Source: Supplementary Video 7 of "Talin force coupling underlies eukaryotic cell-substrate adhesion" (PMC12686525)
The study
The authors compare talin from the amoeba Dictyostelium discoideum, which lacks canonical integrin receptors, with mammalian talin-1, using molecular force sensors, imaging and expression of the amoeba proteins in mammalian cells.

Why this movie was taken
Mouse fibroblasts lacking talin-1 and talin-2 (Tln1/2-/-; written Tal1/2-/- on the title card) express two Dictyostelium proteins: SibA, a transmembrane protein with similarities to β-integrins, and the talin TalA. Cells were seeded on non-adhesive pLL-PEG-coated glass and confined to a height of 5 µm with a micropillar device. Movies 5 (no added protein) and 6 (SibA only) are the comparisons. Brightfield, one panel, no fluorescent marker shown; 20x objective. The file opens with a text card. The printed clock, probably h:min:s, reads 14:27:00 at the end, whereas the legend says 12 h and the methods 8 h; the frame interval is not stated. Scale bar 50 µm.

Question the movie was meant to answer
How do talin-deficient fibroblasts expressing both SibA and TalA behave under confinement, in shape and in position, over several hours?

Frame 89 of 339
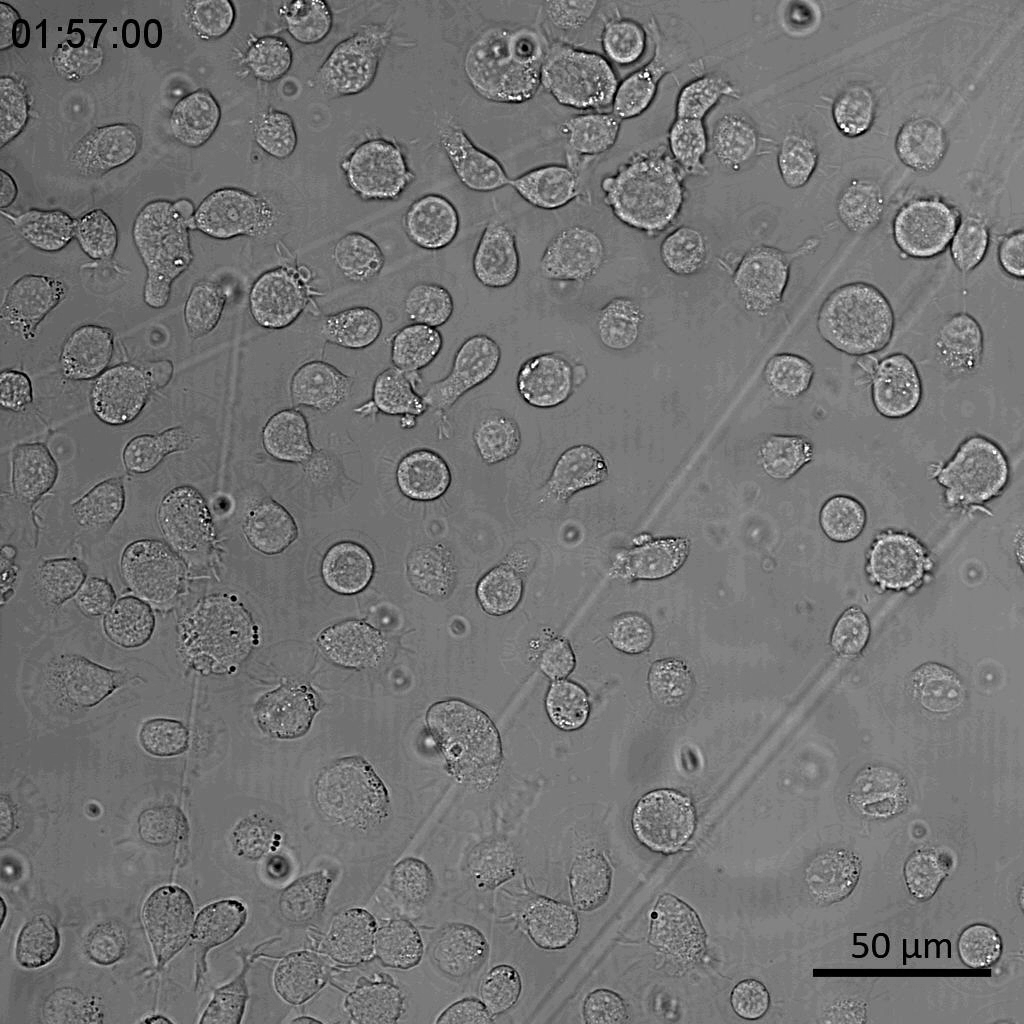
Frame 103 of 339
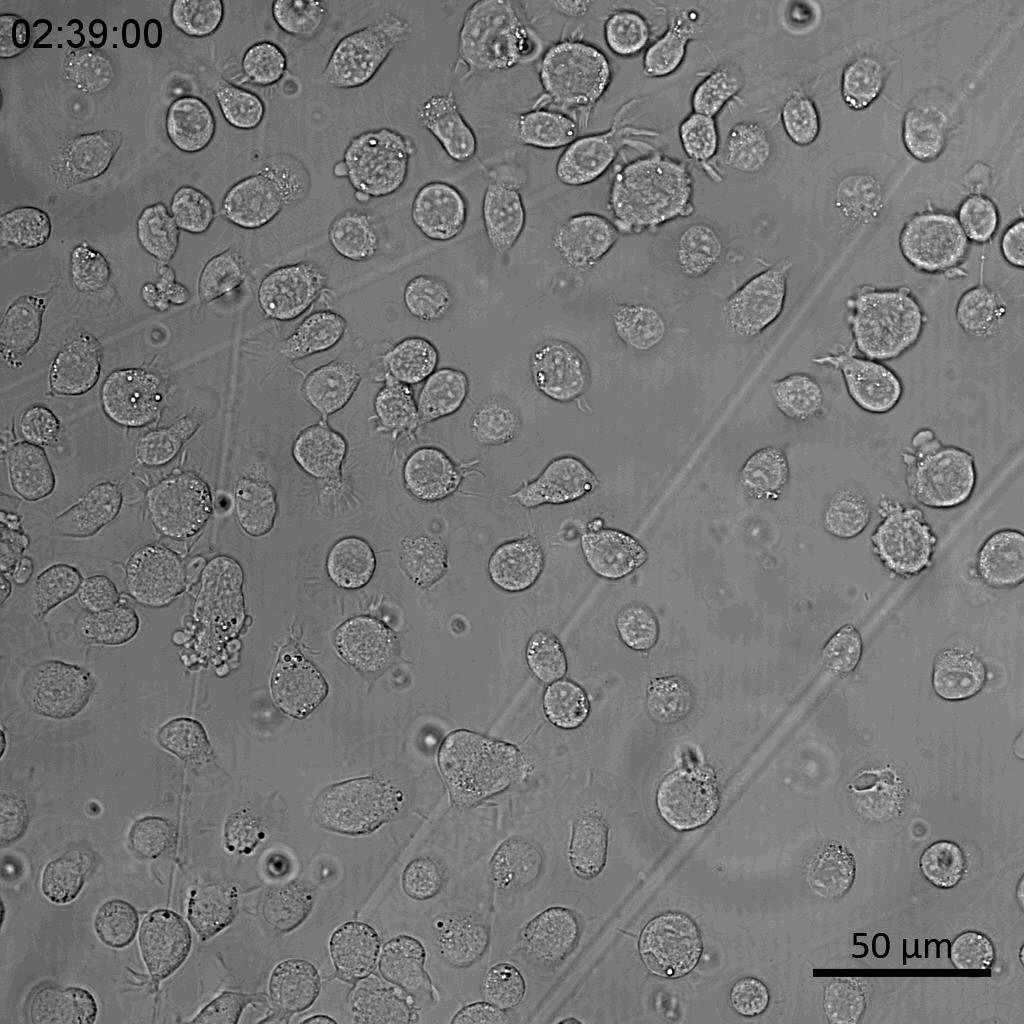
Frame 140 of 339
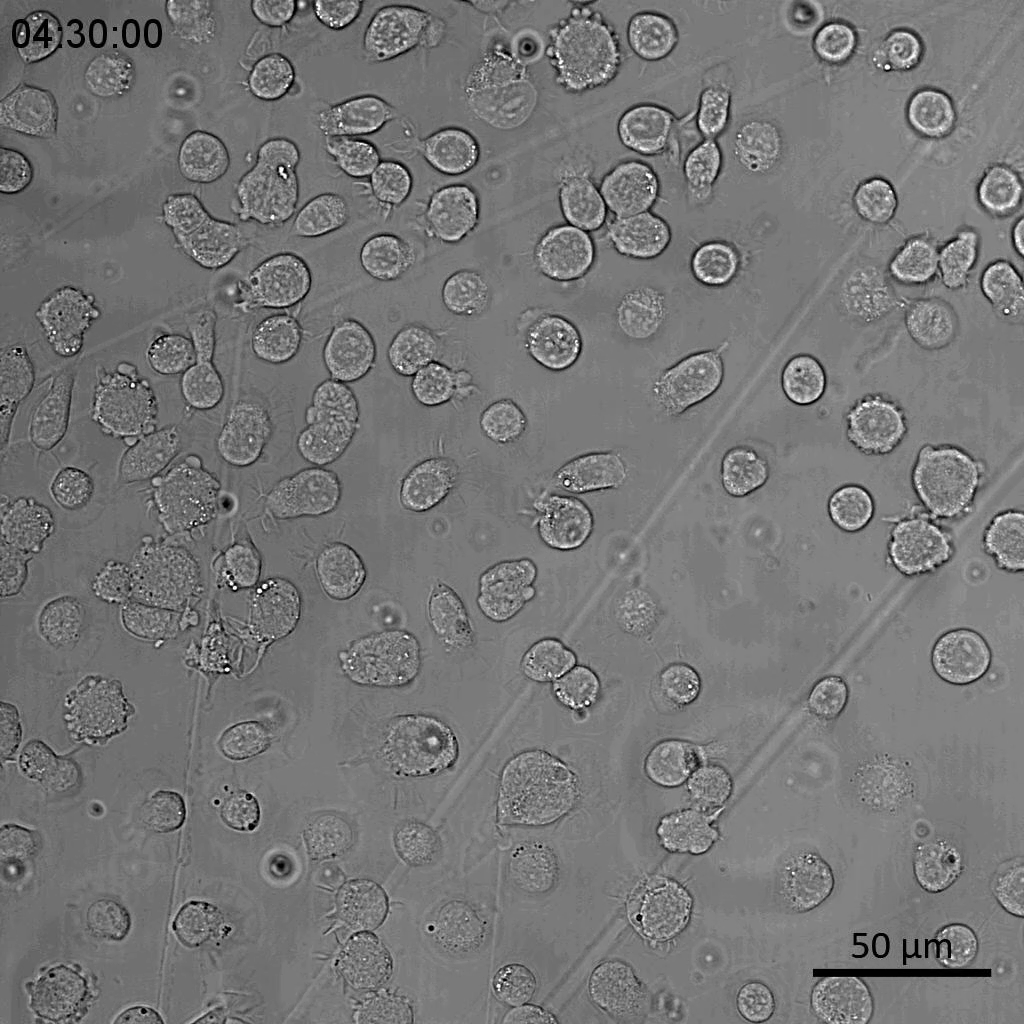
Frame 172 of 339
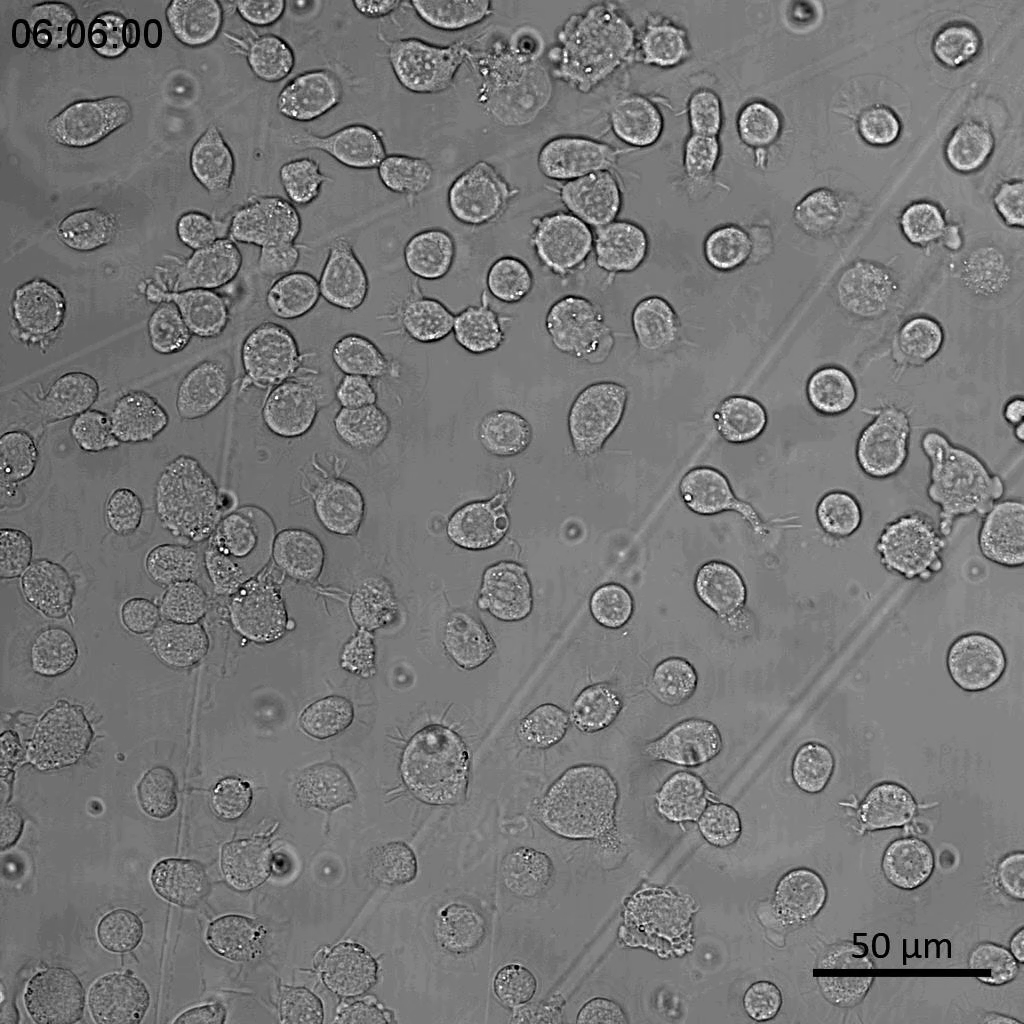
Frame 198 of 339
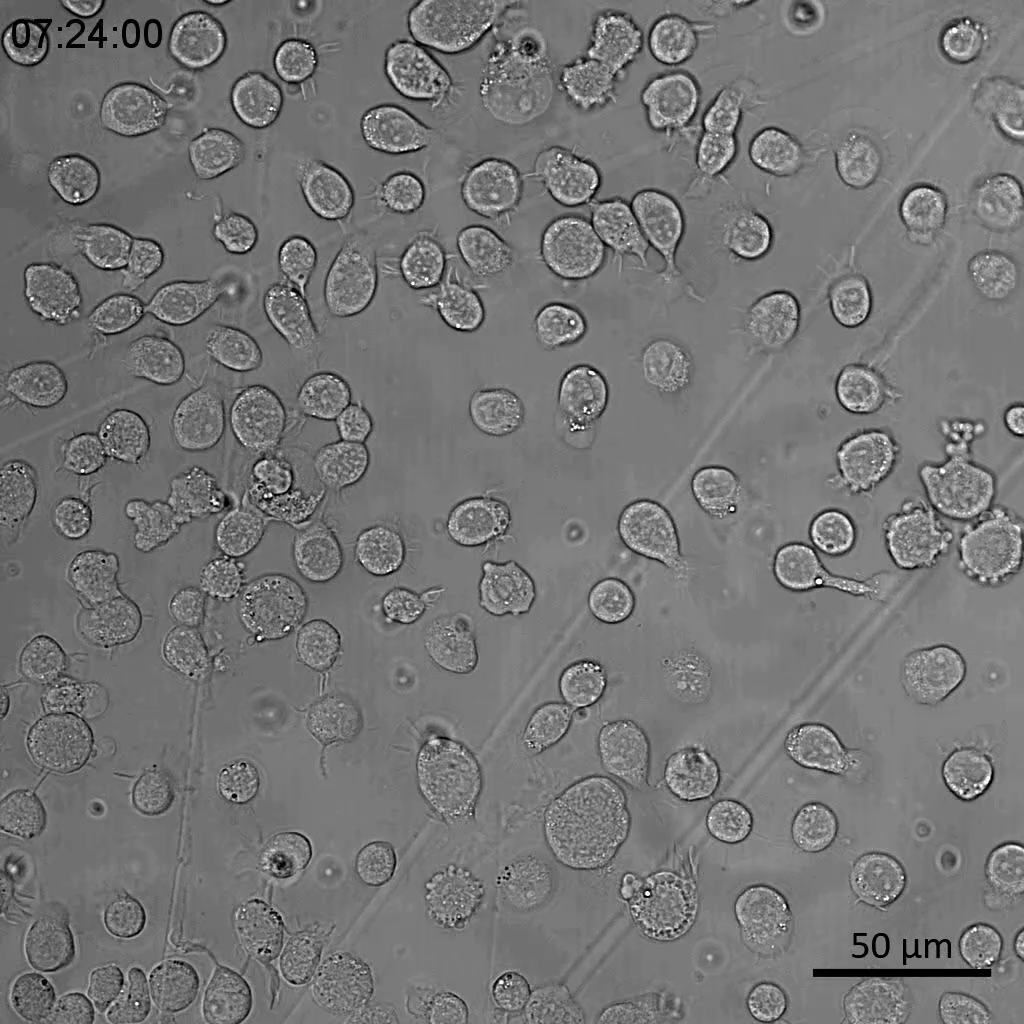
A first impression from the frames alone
A tethered pair stays together for about 8 h, then both partners die almost together. Seen: two cells beside the gap touch from 0:54, part and rejoin (5:33 to 6:06), and are linked by a thin tether at 8:33-9:06. Continuity through the sampled frames suggests that these are the same two cells that are intact at 9:09, roughen by 9:18 and are a bead cluster and a shrunken body by 9:27. Established in other cells: sister cells can die at similar times because they inherit similar protein levels, and unabscised bridges can keep cytoplasm shared. Inference: the tether may be an unfinished division bridge, and shared cytoplasm or shared inheritance may set the time of death. The notes describe the pair and the deaths separately but do not connect them.

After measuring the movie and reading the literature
Two linked cells die six minutes apart
In one pair of talin-lacking mouse cells, joined on and off by a thin thread, both partners started to die within six minutes after at least nine hours together, but this happened in only 1 of 7 long-joined pairs followed and nothing in the movie shows that the thread set the time.

The pair is real, and its deaths are closer together than the first reader could see. What cannot be tested in this brightfield file comes first: whether the cells are sisters, whether their cytoplasm is shared, and what killed them.

Two fibroblasts are already in contact at frame 51 and can be followed by eye to the end; I viewed every frame from 100 to 244 and about every second frame before. Two automatic trackers failed because the cells touch. They sit side by side until about frame 174, then part slightly, with a fine strand visible in many frames up to 233 and invisible in others. At 9:09 both are smooth and joined. At 9:12 the upper cell is shrunken and blebbing, and the lower one carries a knobbed stub. At 9:18 the lower cell blebs too. The gap is 6 min by the clock. It looks like apoptosis; no marker was imaged.

Sisterhood is likely but inferred. In Movie 5, three doublets were seen to arise by division and stay paired, and a fourth drew out a similar strand. Non-adherent fibroblasts are known to stall before final separation (PMC5823655).

Nothing shows that the strand times death. Of seven long-joined pairs followed, one died together; the other six had no death, so they do not test timing. Among five touching or adjacent partnerships with one death, two co-died and three did not. The other co-dying pair, at frame 293, had been apart earlier, so recent common birth is not required. Deaths also become frequent: 15 of 19 timed deaths fall in frames 234-293, and shuffling death times gives p from 0.018 to 0.24 depending on the window. The case was chosen because it coincided, so coincidence remains a serious rival, about 30%.

The source paper analyses only migration in these movies. Fig. 6 was viewed; the Supplementary Information was read as text, without viewing the images of Supp. Figs 8 and 9; the peer review file raises confinement-induced death in Dictyostelium without resolving it. Near-synchronous sister death is established in drug-treated cells and weakens with time since division (PMC4207462; PMC6303304). What is left as new is one pair, under confinement and without a death drug, at least 9 h together. I judge it a new case of a known kind; shared cytoplasm as the clock is about 5%.

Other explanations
(a) Coincidence while death is frequent, about 30%. FOR: 15 of 19 timed deaths fall in frames 234-293; well-separated cells also die within frames 287-293; 11 of 171 death pairs anywhere in the field are within 2 frames. Within 110 px and 2 frames there are 2 pairs against 0.45 expected, p = 0.064; within 80 px 1 against 0.26, p = 0.24; within 150 px 3 against 0.64, p = 0.018. Hand list, and the case was chosen because it coincided. AGAINST: 6 min between long-term partners is still uncommon. (b) Contact or a signal from the first dying cell, with or without the strand, about 15%. Of 5 touching or adjacent partnerships in which one cell died and the partner could be judged, 2 co-died (this pair; two large cells at about (540,780) and (600,790), apart in frames 166-238, touching from about 256, both blebbing at 293) and 3 did not (D6's partner alive beyond 262; D5's partner, in contact until one or two frames before, intact after 247; D8's neighbour lived 35 more frames). One of the two large cells also touched debris, probably this pair's remains, so local conditions may be shared. (c) Open cytoplasmic bridge as the clock, about 5%. FOR: strand present one frame before the first death. AGAINST: often not visible, no midbody, forked at 233; it could be an adhesion or retraction fibre. (d) Identity swap or spliced frames, under 3%. (e) Something else, the rest. Controls: the second starting pair, strand seen about frames 83-97, separated and both lived past 261; the dumbbell at top right stayed joined frames 100-334 with no death. These show that long joining does not itself kill; as neither pair had a death, they do not test synchrony.

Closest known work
Nearest: PMC4207462 (opened at passages): recently divided sister cells die almost synchronously after TRAIL, synchrony weakening with time since division. Same: near-synchronous paired death. Differs: drug-induced, no tether, known lineage, many cells. PMC6303304 (opened at passages): sister leukaemia cells' time-to-death correlates, r = 0.54, under vincristine; it also cites work where antimitotic drugs made sister fates independent. PMC5823655 (opened at passages): non-adherent fibroblasts, including 3T6 and MEFs, stall abscission with a bridge whose midbody proteins vanish within about 3 h; on poly-lysine they stay joined. Differs: no confinement, no talin loss, no paired death. Left as new: only the combination, one long-joined pair in confined talin-null cells dying 6 min apart without a death drug. Openings only: PMC5058720, PMC6702736, PMC9791049 (adhesion and abscission); PMC4496347, PMC2573733 (death spreading through gap junctions). PMC2858974, an id tried from memory for the primary sister-death study, was not available.

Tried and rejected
Texture-energy maps did not separate dead cells from bright rims (which finished only the main movie), so deaths were listed by hand. Template tracking and segmentation tracking lost the pair; their mid-movie coordinates and separations were discarded. The permutation test is only a rough guide: hand list, few nearby pairs, post hoc choice, result depends on the window. Going back in time, D5's and D6's partners showed no clear births, so they are contact partners, not known sisters. A search for death spreading along bridges found germline bridges and nanotubes, nothing on paired death among the titles and openings returned.

